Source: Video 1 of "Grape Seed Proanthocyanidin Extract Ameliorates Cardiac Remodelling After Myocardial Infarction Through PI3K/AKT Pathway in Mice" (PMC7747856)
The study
The authors tie off a coronary artery in mice, and deprive cultured heart-derived cells of oxygen and glucose, then test what GSPE and a PI3K inhibitor (LY294002) do to heart function, fibrosis, cell death and PI3K/AKT signalling. Most cell work uses the H9C2 line; some supplementary experiments use primary neonatal mouse cardiomyocytes.

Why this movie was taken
The file has no descriptive caption. The text says that an MP4 shows the morphology of the neonatal mouse cardiomyocytes, and this is most likely that file. The view is a single round, transmitted-light field of cultured cells with a dark surround, apparently filmed through a microscope eyepiece; no fluorescent marker is described. Treatment, culture age, magnification, frame interval and scale are not given, and no clock or scale bar is visible in the two frames available.

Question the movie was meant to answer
What do the primary neonatal mouse heart cells look like in culture, and what, if anything, do they do during the clip?

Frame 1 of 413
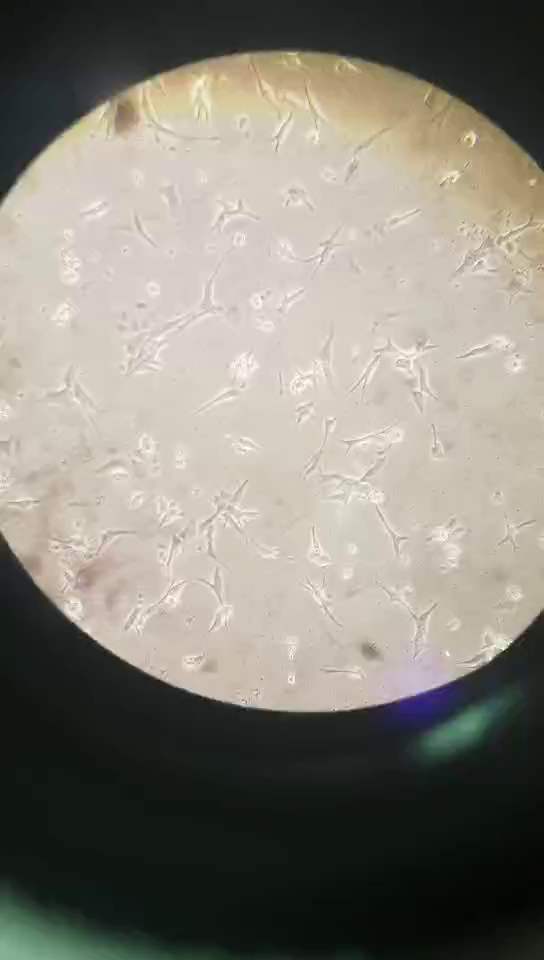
These are probably primary neonatal mouse heart cells, cardiomyocytes freed from their matrix and plated as single cells, and they have reattached but remain sparse. Most attached cells are spindle-shaped or star-shaped, with tapering processes that in places meet a neighbour's, and small clusters are separated by bare substrate. Adhesion and a reorganising cytoskeleton probably draw out these shapes. Small, round, phase-bright cells lie among them; they could be dead or dying, poorly attached or not yet spread, and a still image cannot separate these.

In other work, neonatal cardiomyocytes in culture rebuild myofibrils and often beat spontaneously: membrane depolarisation opens L-type calcium channels, the sarcoplasmic reticulum releases more calcium, and myosin pulls on actin until calcium is pumped away. Where gap junctions form, neighbours can beat together. Cardiac fibroblasts usually contaminate such preparations and can also be spindle-shaped or branched, so shape alone does not identify the myocytes.

The wider study asks whether GSPE protects oxygen- and glucose-starved heart cells through PI3K/AKT survival signalling, but this clip's treatment is unknown. What it can test is contraction: rhythmic shortening of individual cells or clusters against a still background would mark working myocytes. One frame cannot show beating, so only attachment and partial spreading are established.

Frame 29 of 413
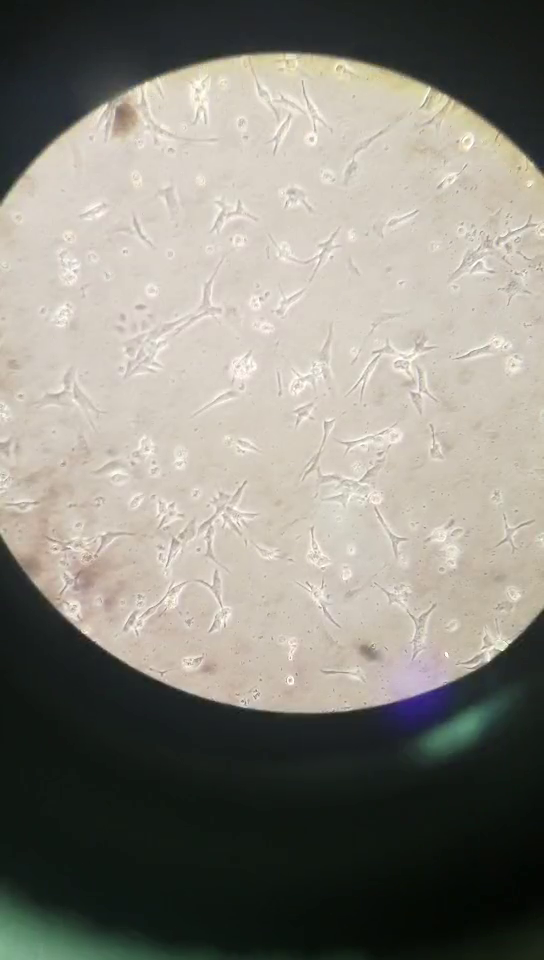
One group of heart cells beats near the end of this interval. The multi-armed cluster that lies above an arched process begins to shorten at about frame 23 and peaks near frame 27, when its centre and the roots of its arms shift by only about 1% of the cluster's span. A separate triangular cell several cell widths away twitches at the same time. A movement confined to certain cells and starting within a few frames is what myosin pulling on actin would produce; camera drift would carry neighbours and debris along too. So these are probably working myocytes.

Most other cells hold their shapes and positions, and the thin extensions that look clearer now were already there, revealed by shifting illumination. If the clip plays at ordinary video speed, which is a guess, about a second has passed: too short for crawling or spreading, and long enough for one beat but not for judging a rhythm. Cells that stayed still may be pausing between beats, or may be fibroblasts.

The round, bright cells also stay put, so they are probably resting on or loosely held by the substrate or neighbours. That does not tell us whether they are alive.

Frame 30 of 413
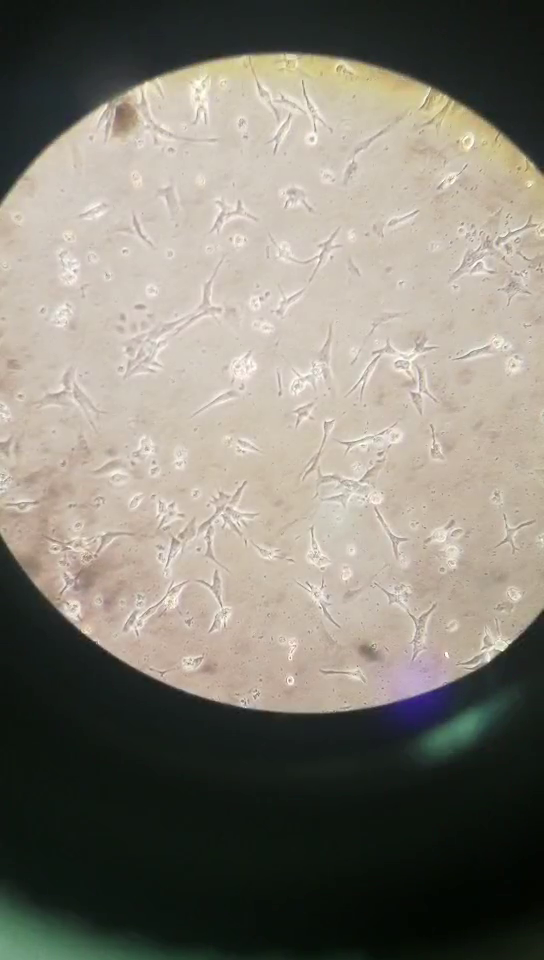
The multi-armed cluster is part-way through relaxing in this single step. It reached peak shortening about three frames ago, and between these frames its centre slides a little further back toward rest. In other work, relaxation follows as calcium is pumped back into the sarcoplasmic reticulum and out of the cell, so that myosin lets go of actin. The broad branched cluster that holds a round bright cell at its edge is just starting to move.

The other spindle and star-shaped cells keep their outlines, and the arched process linking two cell clusters keeps its curve and both ends. The change in tone spans the whole field and comes from the camera or lighting. If the clip runs at ordinary video speed, still a guess, only about a thirtieth of a second has passed, so one step catches just a sliver of a twitch, and the evidence for the beat lies in the frames around it.

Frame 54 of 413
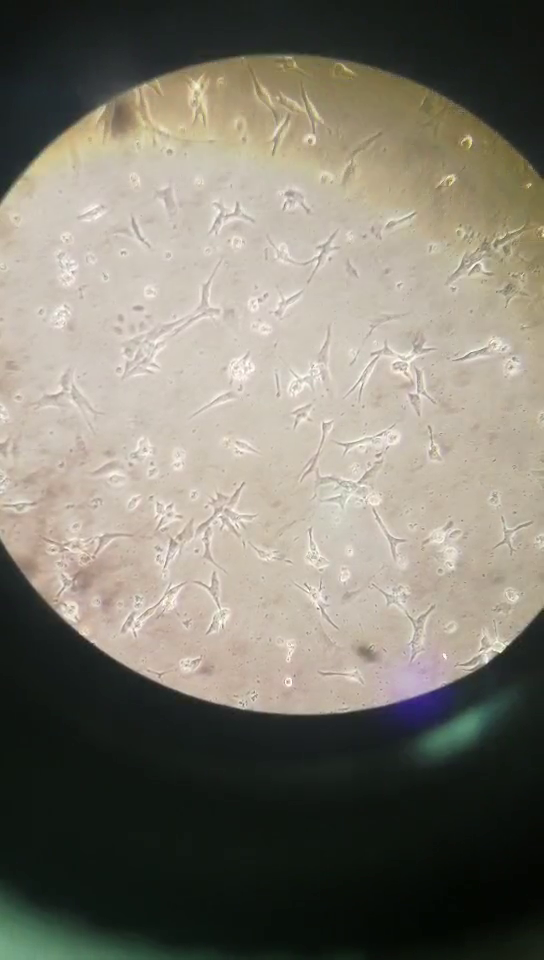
Several groups of heart cells beat in this interval, each at its own moment. The broad branched cluster with a round bright cell at its edge shortens to a peak near frame 33 and is back at rest by about frame 40. A lone spindle cell with one side branch twitches near frame 36. Then the two feet of the arched process contract, the compact foot at about frame 41 and the longer cluster at the other foot at about frame 45. Each pull is small, around 1% of the cluster's span, and stays within those cells.

If playback is at ordinary video speed, still a guess, the twitches last about 0.3 to 0.5 seconds, as expected when calcium rises, drives myosin's pull on actin and is then pumped away. Their different timing suggests that each group follows its own pacemaker, not one wave crossing the culture.

The spindle cells near the advancing shadow seem to lose their fine tips, but this follows the shadow and is most likely lost optical contrast, not contraction or retraction. Cells that stay still could be pausing or could be fibroblasts.

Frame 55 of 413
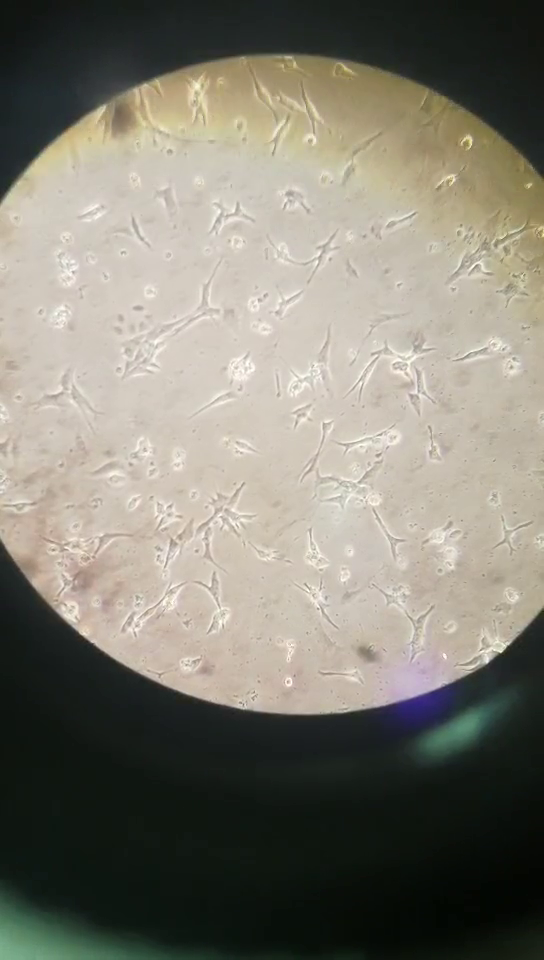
The heart cells are mostly between beats in this single step. Both feet of the arch that contracted in the previous interval hold still or finish relaxing, and no new pull is clear. With several groups beating independently, a thirtieth of a second will often land in the rest phase of most of them, when calcium is low and the myosin heads are disengaged.

Within the shaded margin, a spindle cell again shows a long, faint process running from its tip, and the nearby cluster shows a thin extension that was barely visible one frame earlier. At ordinary video speed, still a guess, that is far too fast for growth, since in other work actin-driven protrusions lengthen over minutes. The cell body does not shift either, as it would if the cell had been contracting. The processes were therefore probably there throughout and became visible as lighting or video compression changed, so the lost tips were an optical effect and not retraction.

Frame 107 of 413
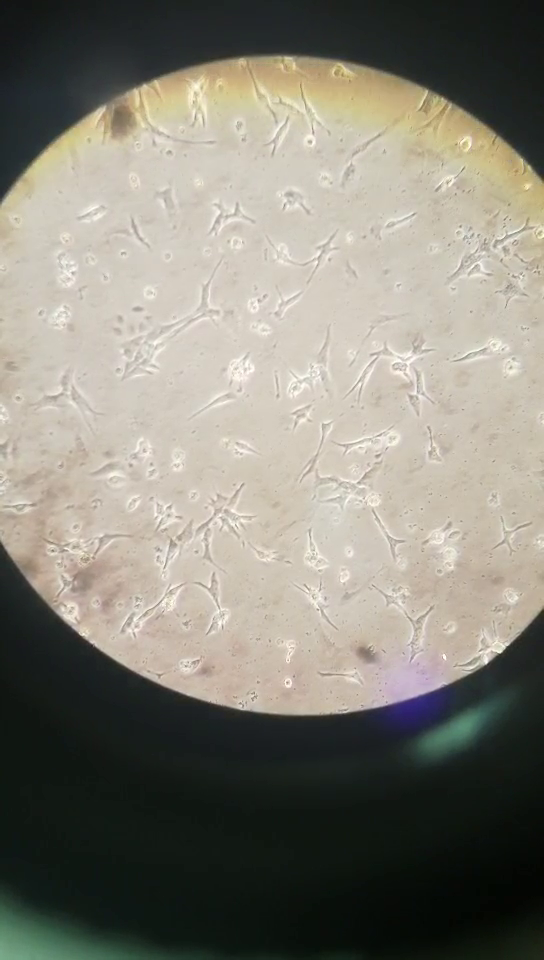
The heart cells beat repeatedly in this interval, and separate groups keep different rhythms. The compact foot of the arch contracts three times (near frames 60, 77 and 100). The multi-armed cluster contracts twice (near 67 and 92), and so do the broad cluster with the round bright cell (near 69 and 93) and the lone side-branched spindle cell (near 61 and 85). The elongated cluster beside a patch of small dark oval bodies gives one slower, larger twitch at about frame 64, with both its ends moving together. The multi-armed cluster right of centre twitches near 92 and the branched marginal cluster near 96.

If playback is at ordinary video speed, still a guess, the fastest group beats about every 0.65 seconds and others about once a second. Such spread fits sparse culture: in other work, isolated mouse myocytes averaged 1.1 seconds between beats, with a range from 0.12 to 5.3 seconds (PMC8178324).

The long spindle cell keeps its thin process at full length as the shadow withdraws, so the faded tips were lost contrast. Small round bodies beside the marginal cluster may be blebs, cell fragments or debris, and their appearance alone does not show that cells are dying.

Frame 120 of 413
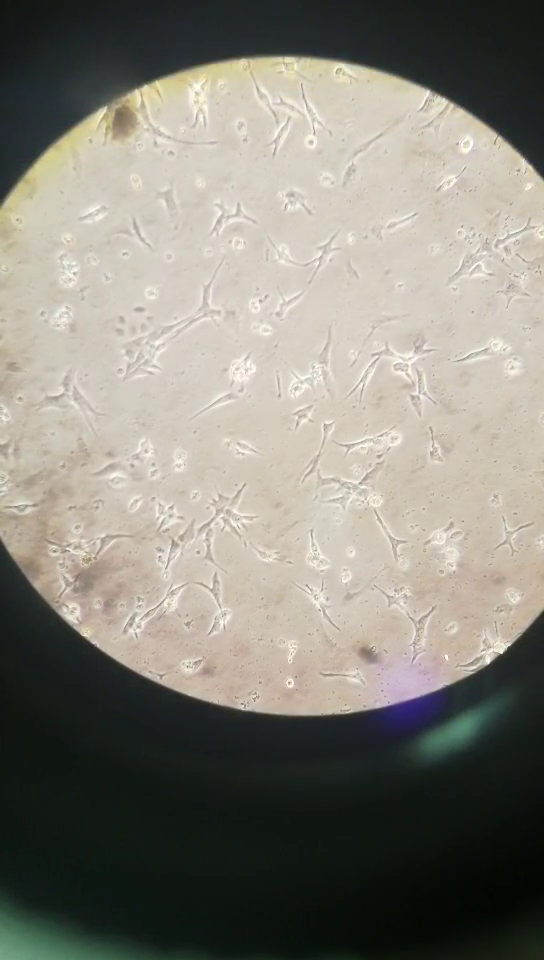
A few heart cells twitch in this short interval while others rest. A compact bright cluster near the centre begins to shorten at about frame 112 and peaks near 117, and the lone side-branched spindle cell contracts at about frame 116. The compact foot of the arch starts its next beat near frame 116 and reaches its peak at frame 120. The broad cluster with the round bright cell begins to shorten from about frame 118.

The multi-armed cluster above the arch is in its rest phase, which is why its arms and contacts look unchanged between these frames. At ordinary video speed, still a guess, about 0.4 seconds has passed, less than half its cycle. Resting cells and non-beating fibroblasts look alike over so short a time, but a cell seen to shorten before can be called a resting myocyte with more confidence.

The branched cells at the margin keep their outlines as the shade clears, so their fading was again optical. The whole field also shifts very slightly as one, which is camera movement; the twitches are what remains beyond that shared shift.

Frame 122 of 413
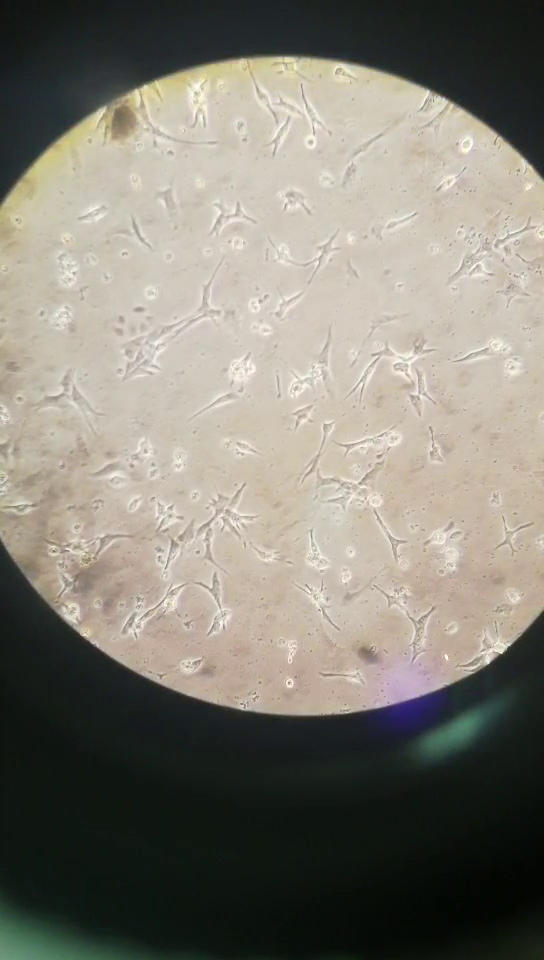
One group of heart cells contracts as others let go. In these two steps the multi-armed cluster starts a new beat, its centre moving by roughly a third of a full twitch, while the compact foot of the arch is past its peak and relaxing. The broad cluster with the round bright cell reaches its peak at frame 122. Neighbouring groups are therefore in opposite phases of the cycle at the same moment, one with myosin being engaged by rising calcium and another with calcium presumably being cleared.

The arched process itself keeps its curve and both its ends even though its compact foot is beating. The pull is small and stays mostly in the foot, probably because adhesions take up the load before it reaches the arch. A faint process beside a branched cell near the lower margin looks clearer, but the cell body does not shift, so this is a contrast change and not growth.

At ordinary video speed, still a guess, about 0.07 seconds has passed, enough to catch the rise of a twitch but not its whole course.

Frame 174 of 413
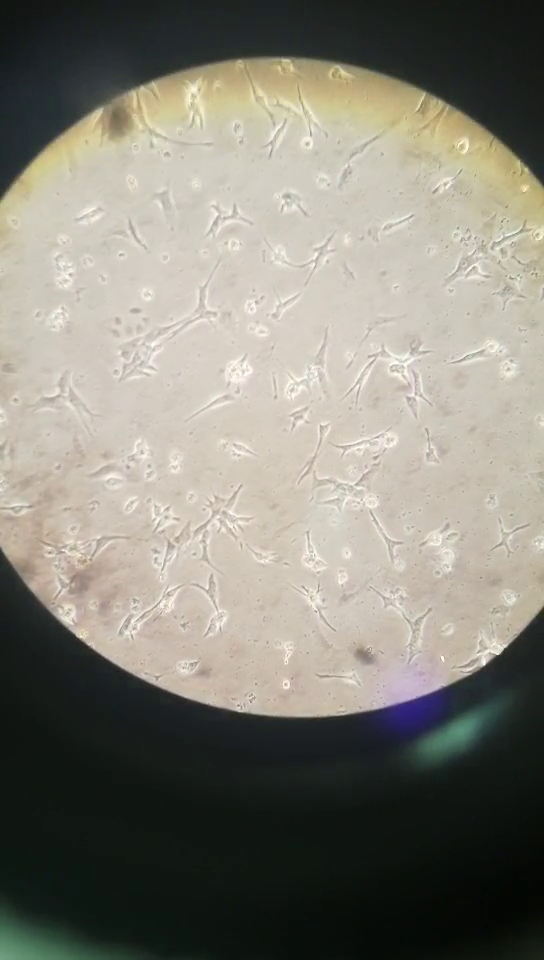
The heart cells go through several beats in this interval, and the groups remain out of step. The multi-armed cluster contracts near frames 127 and 159, and the separate triangular cell contracts within about a frame of it both times. The compact foot of the arch contracts near 141 and 160, the broad cluster near 145, the elongated cluster near 142 and the branched marginal cluster near 149. The longer foot of the arch, silent since about frame 45, contracts again near 162.

Two points about coupling follow. The two feet share an arch yet beat at different rates, so whatever joins them is not passing every impulse. The triangular cell keeps time with the multi-armed cluster despite a wide gap, and a small spindle cell between them moves weakly in step in some beats. Thin processes may carry current or pull between them, but the movie shows only the matching times.

At ordinary video speed, still a guess, about 1.7 seconds has passed. The star-shaped cell with its curved tether shows no convincing twitch, and its round neighbour keeps its spacing. The long spindle cell fades only with the shade.

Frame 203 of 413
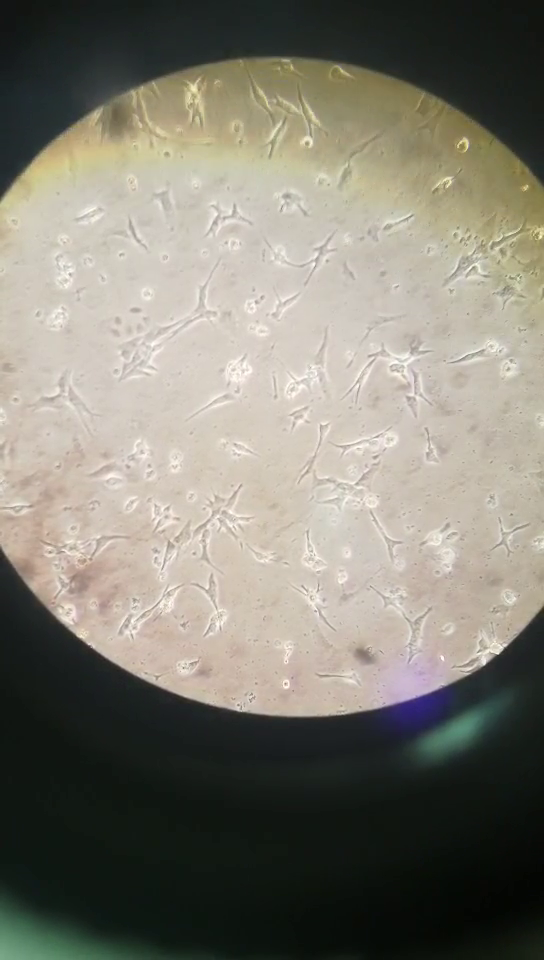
The heart cells keep beating in separate rhythms. A compact bright cluster near the centre twitches at about frame 175, the broad cluster near 178 and the compact foot of the arch near 179. The multi-armed cluster and its distant triangular partner contract together near 193, the branched marginal cluster peaks near 192 and the side-branched spindle cell near 197. The compact foot contracts once more near 201, so it is the fastest of the groups. The longer foot of the arch stays at rest throughout.

The marginal cluster's contraction is slower than the others, lasting about half a second if playback is at ordinary video speed, still a guess. Its cells draw inward along the cluster, as expected when connected cells shorten together against their adhesions.

As the shade spreads over the margin late in the interval, the long spindle cell grows fainter but keeps its length and both tips, so the fading is optical. Its stillness does not identify it: a fibroblast and a resting or injured myocyte would look the same.

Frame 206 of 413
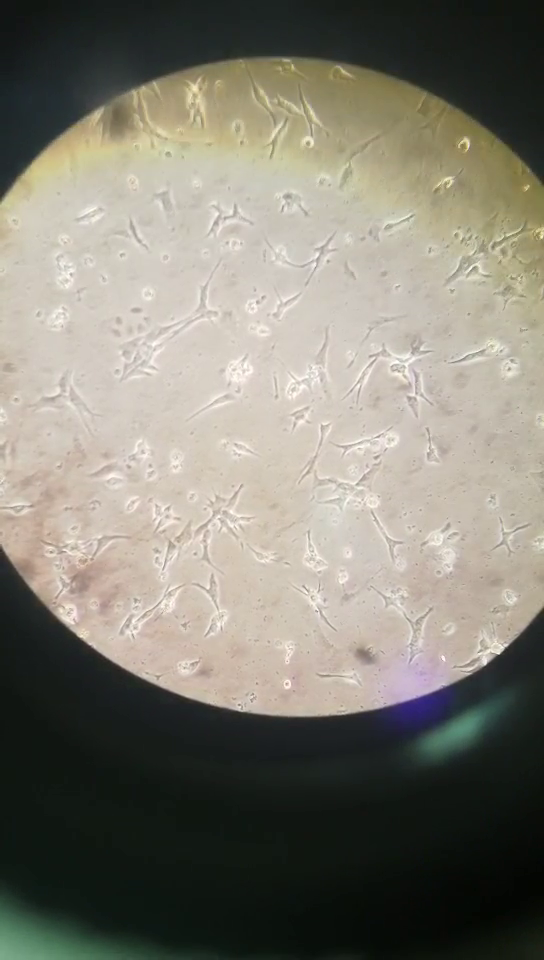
The heart cells again show opposite phases at one moment. The compact foot of the arch is relaxing from the beat that peaked near frame 201, while the broad cluster with the round bright cell begins a new contraction and makes much of its shortening within these three steps. The multi-armed cluster is at rest between beats.

At ordinary video speed, still a guess, about 0.1 seconds has passed. In other work that is enough for calcium to rise and a myocyte to shorten noticeably, but usually too short for full relaxation, which matches a group caught on its way into a twitch.

The star-shaped cell keeps its curved tether to its round neighbour. The shade spreads over the marginal cluster and begins to draw back, which makes small movements there impossible to judge, so any change in those cells is treated as optical.

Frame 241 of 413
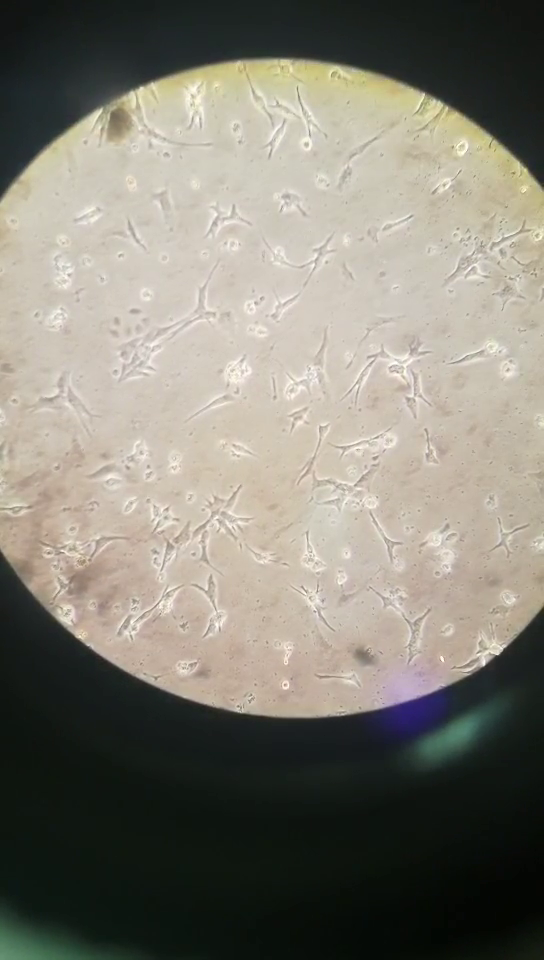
Nearly every beating group contracts at least once in this interval. The broad cluster peaks near frame 209, the compact foot of the arch near 220 and 240, and the multi-armed cluster with its triangular partner near 222. The elongated cluster beside the dark oval bodies gives one strong twitch near 229, with both its ends moving within about a frame of each other. The oval bodies beside it do not move, so it is the cluster that shortens and not the field that shifts. The multi-armed cluster right of centre twitches at its junction near 232, about 140 frames after its last beat.

With the shade almost gone, the branched marginal cluster can be followed too, and its arms draw inward to a peak near 237. At ordinary video speed, still a guess, about 1.2 seconds has passed. Each group repeats its own interval, which points to local pacemaking by membrane currents and calcium cycling within each cluster.

The long spindle cell there shows its whole tapering tail and keeps its length, so it is either not a beating cell or is resting.

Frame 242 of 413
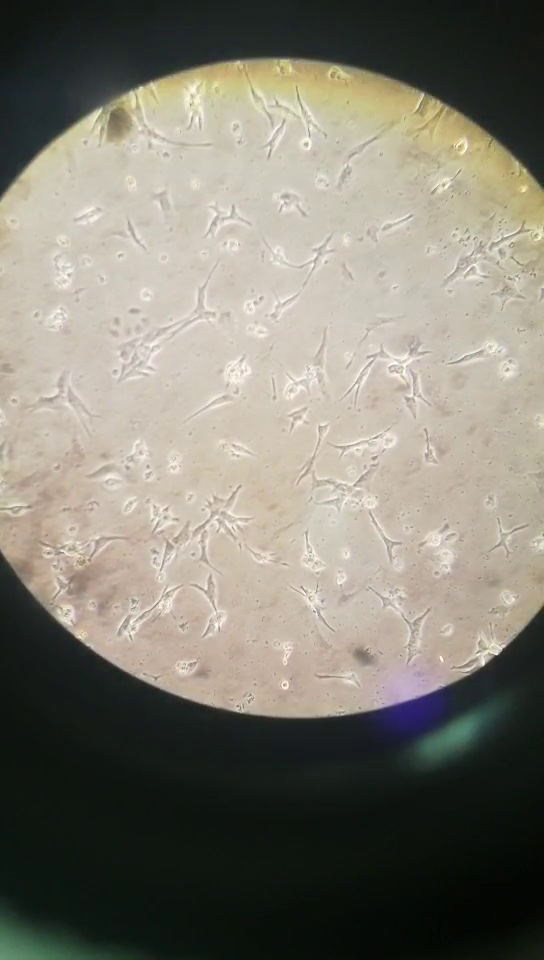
The broad cluster is shortening and two other groups are relaxing in this single step. The broad cluster began its beat near frame 240 and moves a clear further amount here. The compact foot of the arch, which peaked near 240, and the branched marginal cluster, which peaked near 237, both slide back toward rest. The multi-armed cluster is still between beats. No common signal is driving the culture at this moment; the groups are simply at different points of their own cycles.

As the shade thickens again at the margin, the far tip of the long spindle cell's tail becomes harder to see, but its cell body and the darker cell at its other end hold their spacing, so the tip has lost contrast and not withdrawn. At ordinary video speed, still a guess, about a thirtieth of a second has passed, a small part of a twitch.

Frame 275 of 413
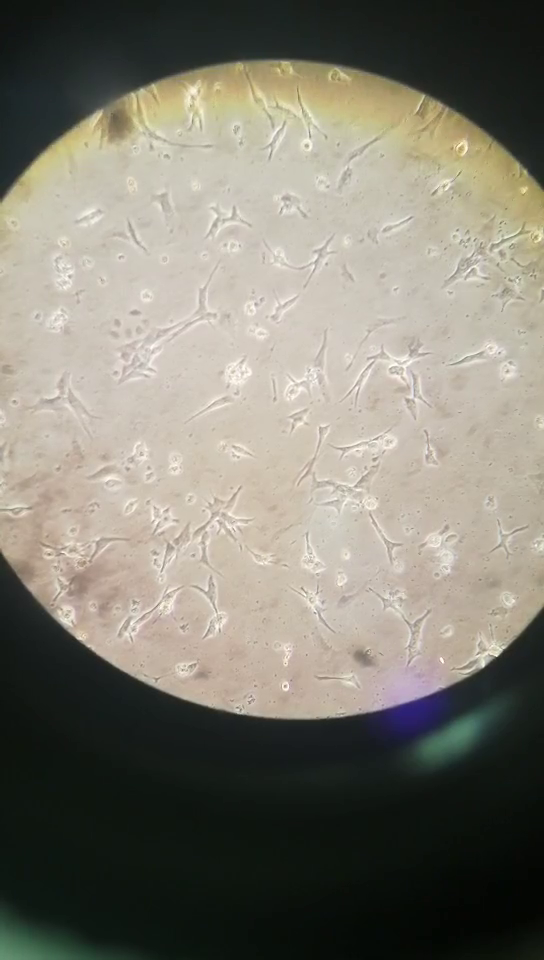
The heart cells beat throughout this interval. The broad cluster peaks near frame 244 and again near 272, the multi-armed cluster above the arch and its triangular partner near 251 to 254, and the compact foot of the arch near 262. The longer foot contracts near 269, more than 100 frames after its last beat, so the two feet still run at very different rates. The branched marginal cluster shortens again from about frame 260. At the end, the elongated cluster is caught in the act: its new contraction starts near 272 and is well advanced by 275.

The multi-armed cluster right of centre rests here, its arms and junction keeping their spacing. That fits the long pause seen between its earlier twitches and shows how easily one could mistake a slow group for a silent one.

At ordinary video speed, still a guess, this interval lasts about 1.1 seconds. In other work, isolated mouse myocytes in one culture also varied from several beats a second to one every few seconds (PMC8178324). The spindle cell beside the resting cluster stays the same distance from the round cells at its tip, and the marginal cells fade only with the shade.

